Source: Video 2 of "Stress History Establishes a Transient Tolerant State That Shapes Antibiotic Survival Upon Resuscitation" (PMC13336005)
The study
The authors load stationary-phase Escherichia coli (MG1655) into a microfluidic device of narrow dead-end trenches, give fresh medium with a beta-lactam antibiotic, and follow single lineages by time-lapse imaging and machine-learning segmentation.

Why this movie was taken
It shows one example lineage for each of three response classes; the authors' class name is printed above each plot. Three rows, each with a greyscale trench image (phase contrast according to the methods; closed end apparently at the top), the segmented mask of the tracked top cell (cyan on black), and that cell's length trace (natural log of length in µm against minutes since treatment start). The red dot is the current time point. Red shading marks 4 h (0 to 240 min) of 50 µg/mL ampicillin; by the methods, spent medium flows before it and drug-free fresh medium after. The axis runs from about -35 to 720 min. Frame interval is not stated for this movie (roughly 6 min from the axis); no scale bar.

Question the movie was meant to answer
How do the size, growth and fate of individual cells compare before, during and after the antibiotic?

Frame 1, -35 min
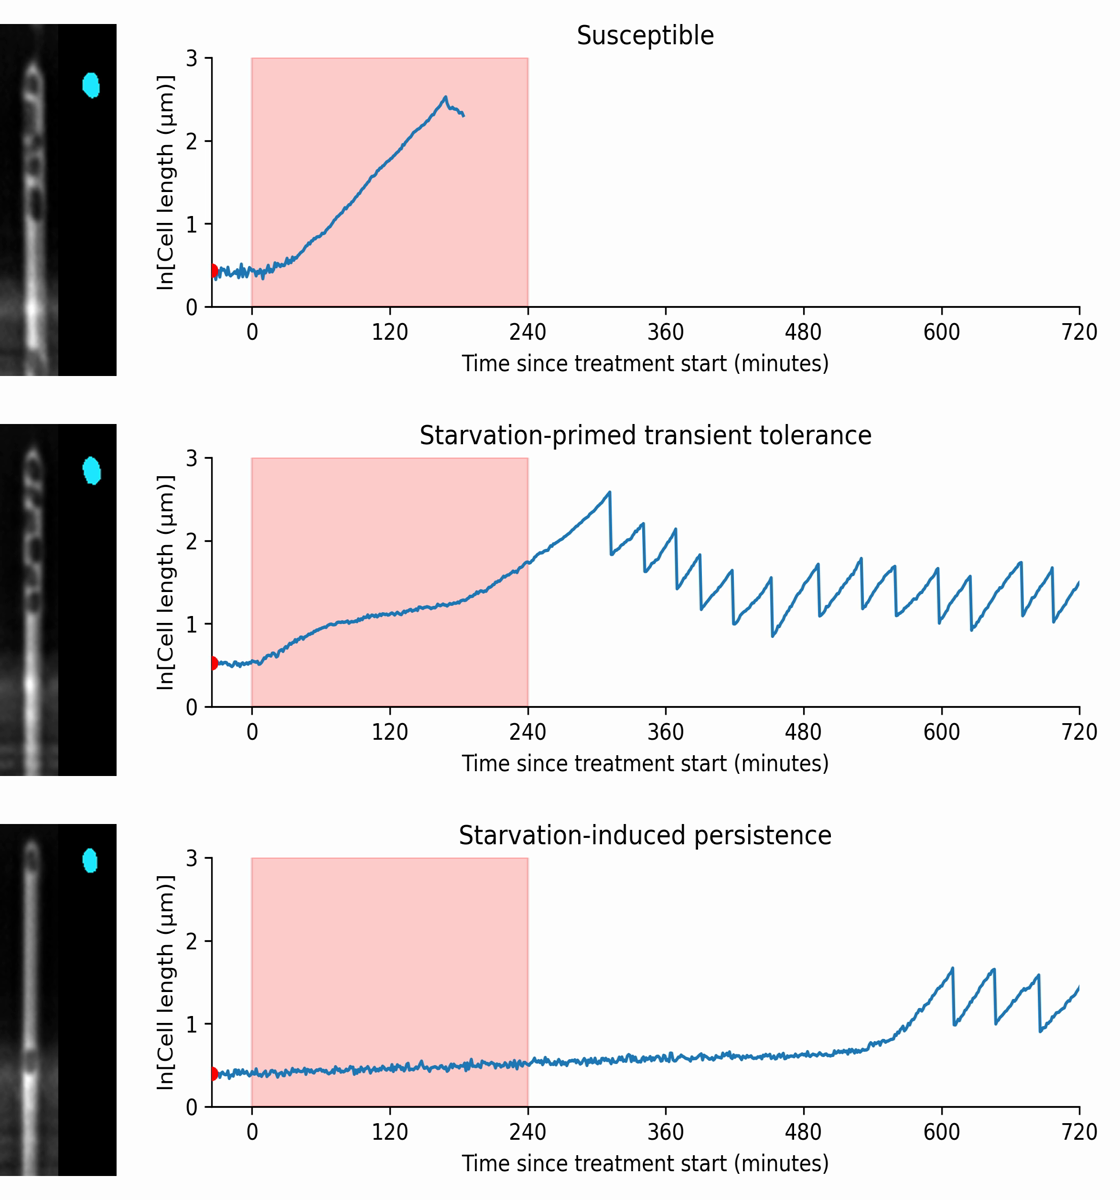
These *Escherichia coli* cells are starved and not growing, held in narrow dead-end trenches where medium reaches them by diffusion from the open end. The cell at the closed end stays in place as its descendants are pushed outward, so one lineage can be followed for hours.

A growing *E. coli* lengthens by inserting new peptidoglycan into its side wall, then builds a septum and divides. Ampicillin acylates the penicillin-binding proteins that crosslink this wall. In other work, killing depends largely on active growth, because wall cutting and futile synthesis continue without proper crosslinking until the cell lyses. Fresh medium and drug will arrive together here, so the experiment asks how each cell's exit from starvation determines its fate.

At -35 min, spent medium is still flowing. The three tracked cells are short and stubby, with ln lengths near 0.4, 0.5 and 0.4, or about 1.5 to 1.7 µm. Their pre-treatment traces are flat apart from measurement jitter, so they show no net elongation. Such small size fits the reductive division known from stationary phase, probably with ppGpp and RpoS restraining growth. Neighbours in the trenches are similarly compact. Size alone barely separates the three cells, so any difference in physiology is still hidden.

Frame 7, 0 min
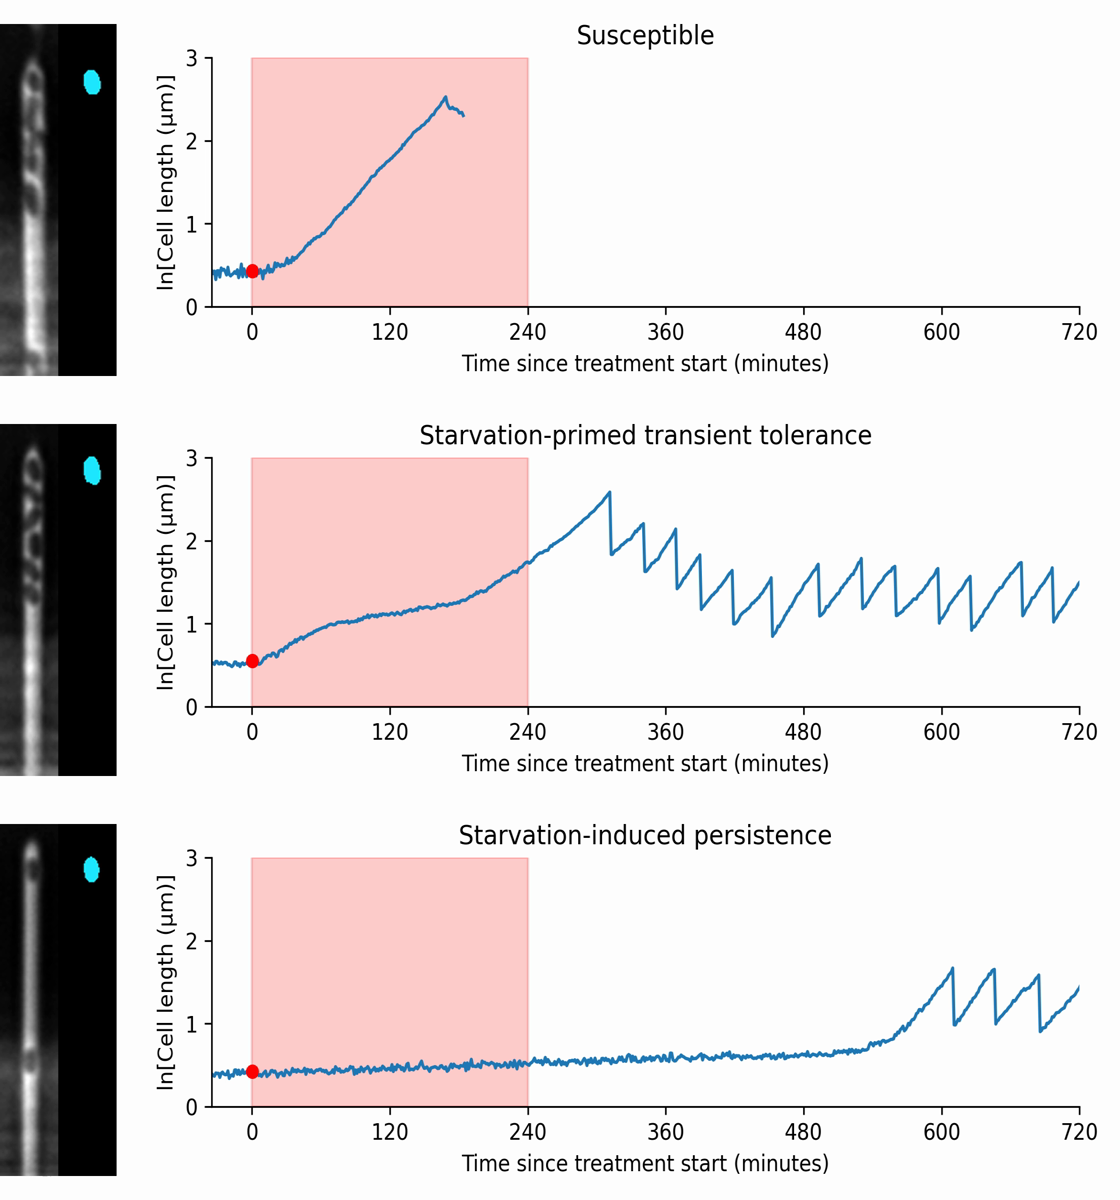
The three cells remain growth-arrested up to the moment of the switch. Over these 35 minutes none divides, and their ln lengths stay near 0.4, 0.5 and 0.4, varying only within measurement noise. At a fast-growth doubling time of 20 to 30 minutes, ln length would have risen by about 0.8 to 1.2, so wall insertion along the side wall must be close to zero.

The cells do shift and tilt within their trenches, and neighbours in the two fuller trenches repack. The starved cells are evidently small enough to fit loosely. This is probably passive jostling by thermal motion or flow, since it comes with no gain in length.

At 0 min, fresh medium and ampicillin begin to arrive together, but no response is visible yet. The cells start treatment alike in growth as well as nearly alike in size. What will separate them is probably how fast each restarts metabolism and wall synthesis, which length cannot yet reveal.

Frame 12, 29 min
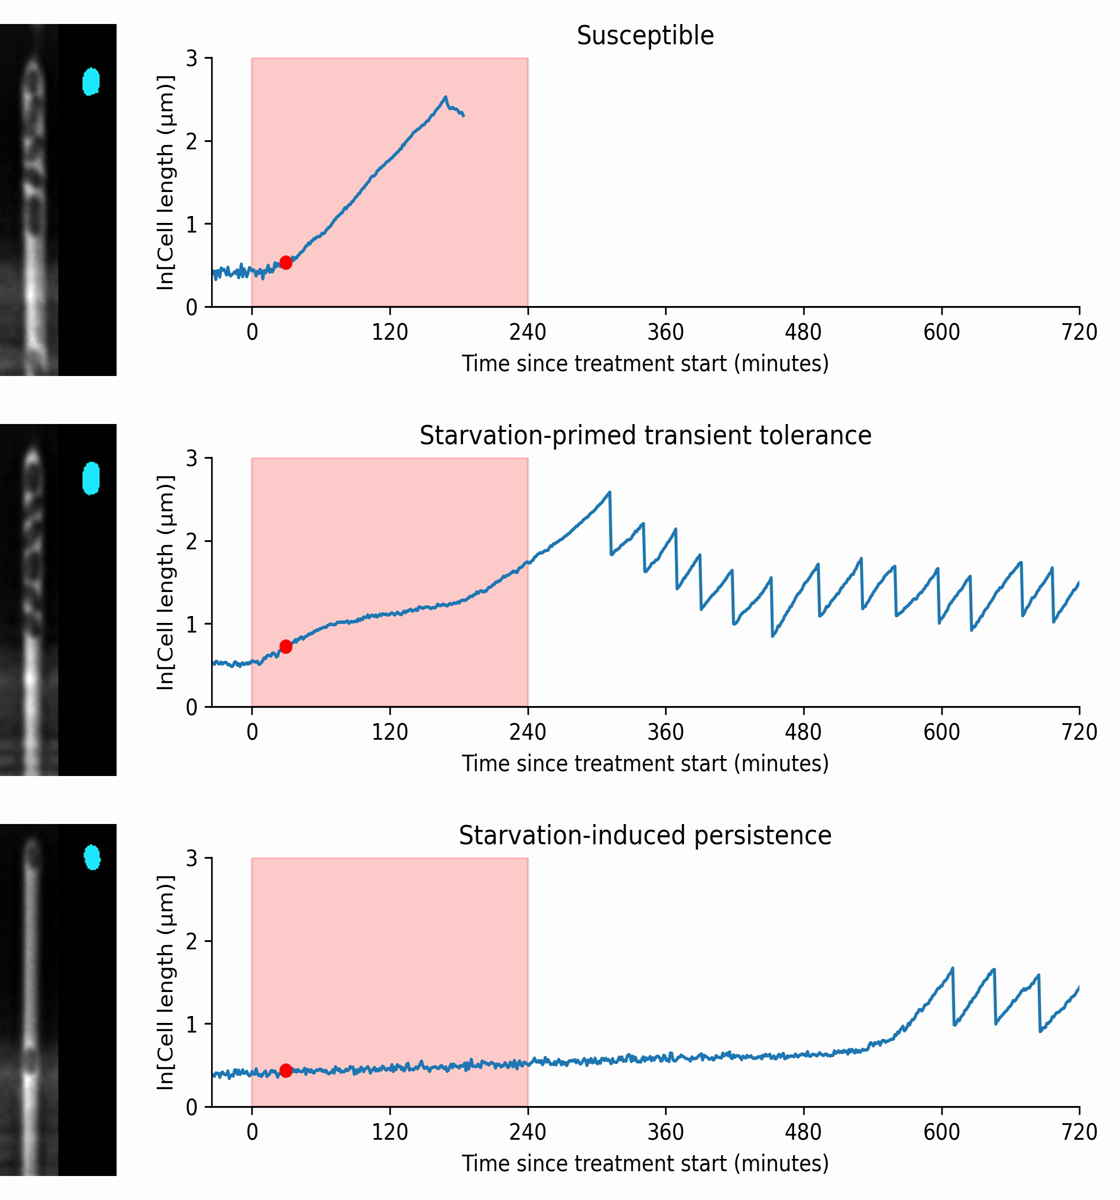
Two of the three cells are leaving starvation despite the ampicillin, and the cell classed as tolerant wakes first. It begins lengthening about 6 to 12 minutes after the switch and reaches ln length near 0.72 from a baseline of about 0.52, roughly 20% longer. The susceptible cell stays flat until about 18 minutes, then rises to about 0.53, an early gain only just clear of its noise. The persister remains near 0.43, still dormant.

Regrowth probably means that nutrients have lowered ppGpp and restarted ribosome and envelope synthesis, with enough wall insertion continuing to lengthen the cell. Osmotic swelling alone is less likely, because the lengthening is gradual and starts at different times. No tracked cell divides or lyses.

My earlier guess that restart speed would separate the fates needs correcting: the tolerant cell restarts before the susceptible one, so a longer lag cannot explain its tolerance. What happens after waking, perhaps how the cell responds to wall damage, must matter too.

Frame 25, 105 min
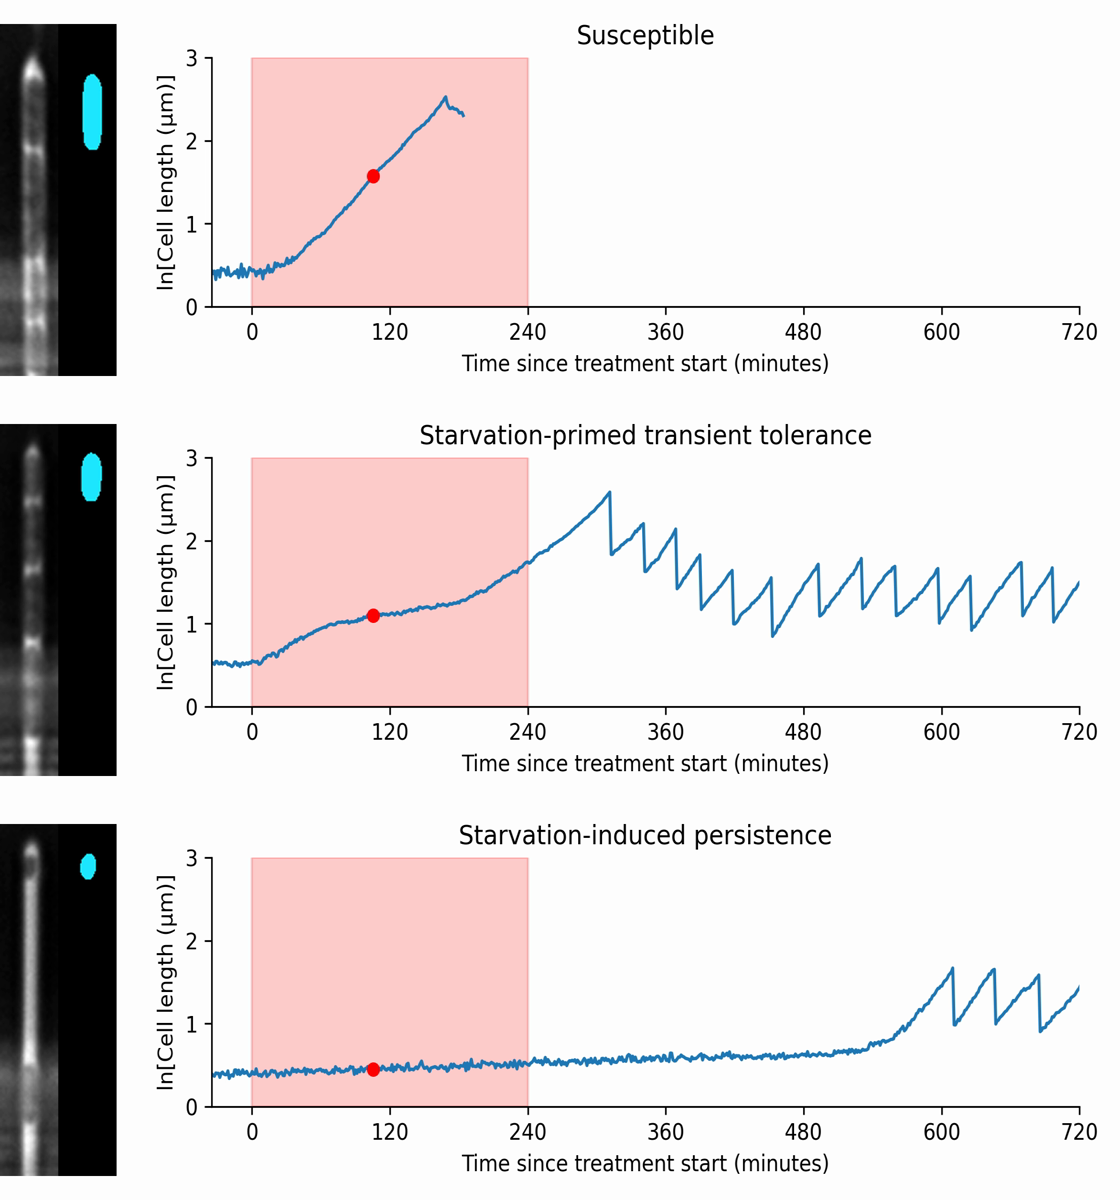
The two awakened cells now diverge in growth rate: the susceptible cell accelerates while the tolerant one brakes. The susceptible cell goes from ln length 0.53 to about 1.58 (roughly 4.9 µm), doubling about every 45 minutes from 53 min onward, and overtakes the tolerant cell near 70 min. The tolerant cell reaches about 1.0 by 70 min, then slows to 1.10 (about 3 µm), an apparent doubling time near four hours. Its immediate neighbour meanwhile keeps doubling about every 45 minutes, to roughly 4 µm, so the brake belongs to the cell and not to the trench.

The susceptible cell does not divide and is becoming a filament. Ampicillin has probably blocked septal crosslinking by PBP3 while enough side-wall synthesis survives for elongation; SOS-linked division arrest could contribute.

The tolerant cell's slowing, after the earlier start, supports the idea that behaviour after waking matters. It may reflect wall damage or an induced stress response that limits growth, and slower growth could reduce lethal futile wall turnover. The persister stays near 0.45, still dormant, although a cell near the open end of the same trench wakes at about 35 to 45 min and lengthens from 1.5 to 3.8 µm. Nutrients therefore enter that trench, and the persister's arrest is probably internal. No tracked cell has lysed.

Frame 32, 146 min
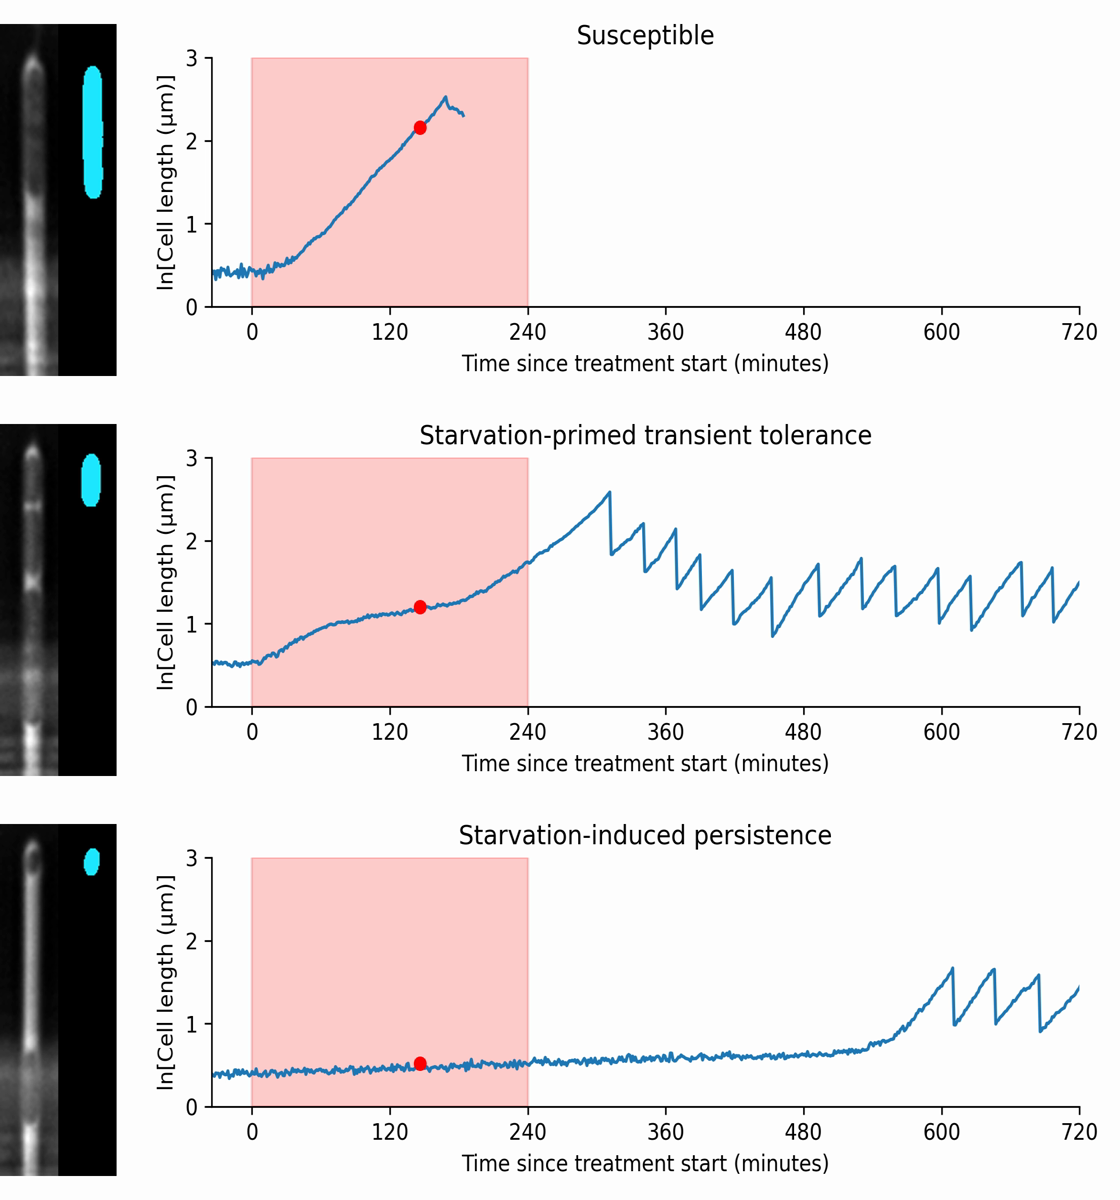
The susceptible cell keeps filamenting at nearly its earlier rate, while the tolerant cell holds back. The susceptible cell rises from ln length 1.58 to about 2.16, or 4.9 to 8.7 µm. Its near-straight log trace means growth in proportion to its size, doubling about every 45 to 50 minutes without dividing. Ampicillin has not yet stopped its biosynthesis, although the new wall is probably poorly crosslinked and increasingly fragile.

The neighbour just outward of it, also a filament, disappears between 128 and 134 min without a pale remnant. Lysis and washout are both possible, because the outermost cell in the tolerant cell's trench vanishes in the same interval.

The tolerant cell gains only about 0.1 in ln length, reaching roughly 3.3 µm. This sustained slow growth probably means restrained wall synthesis rather than a brief stall. Its faster neighbour reaches about 5.5 µm by 128 min, then shortens abruptly to about 4.4 µm and stops growing while still dark, probably an early sign of envelope failure. The companion in the persister's trench likewise stalls near 4.8 µm. The persister averages about 0.47, a drift above its noise, so "dormant" may hide very slow growth or swelling. All three tracked cells remain intact.

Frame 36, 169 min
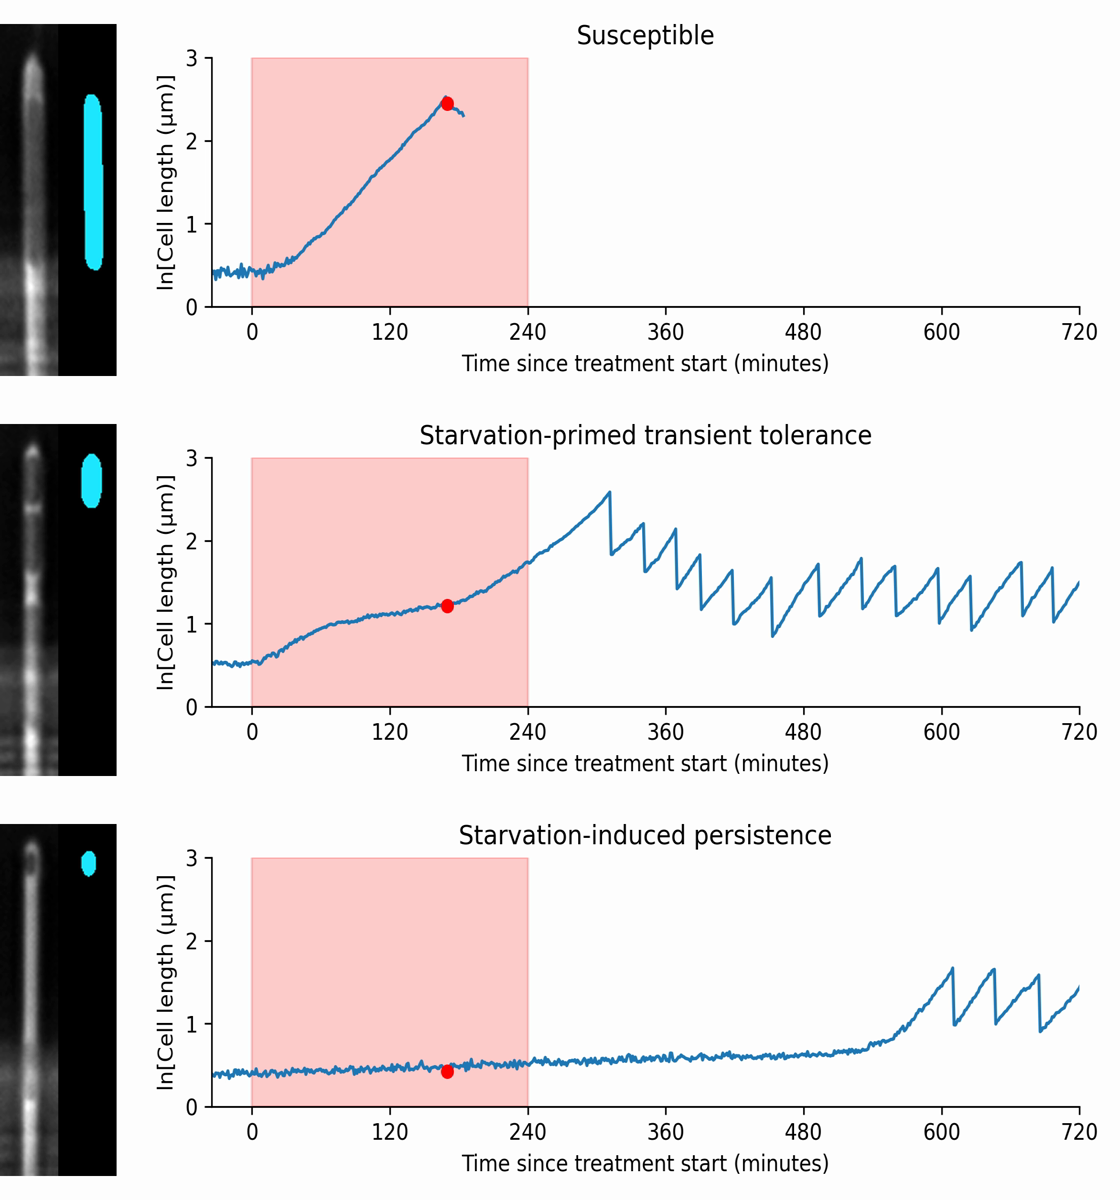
The susceptible filament stops growing and lyses: its envelope fails between 164 and 169 min. It doubles about every 45 minutes to a peak near ln length 2.5 (about 12 µm) at 168 min, then dips to 2.45. Within one six-minute interval its uniformly dark body loses about a third of its contrast, and its inner pole retreats about 2 µm from the closed end. Cytoplasm escaping through a wall breach explains the sudden paling, the retreat and the end of elongation together. Because growth does not slow beforehand, biosynthesis probably outran a weakened wall rather than gradually shutting down.

Other growing cells fail at nearly the same time. In the tolerant cell's trench, the third cell pales in place between 158 and 164 min and leaves an unmoving ghost. In the persister's trench, the elongated companion pales and shrinks between 152 and 158 min. Cells that woke and elongated under ampicillin are thus dying beside both eventual survivors, which shows that drug reaches those trenches.

The tolerant cell gains only about 0.02, staying near 3.4 µm and dark. The persister dips to 0.43 in this frame, but its readings average about 0.48, so its slow drift continues.

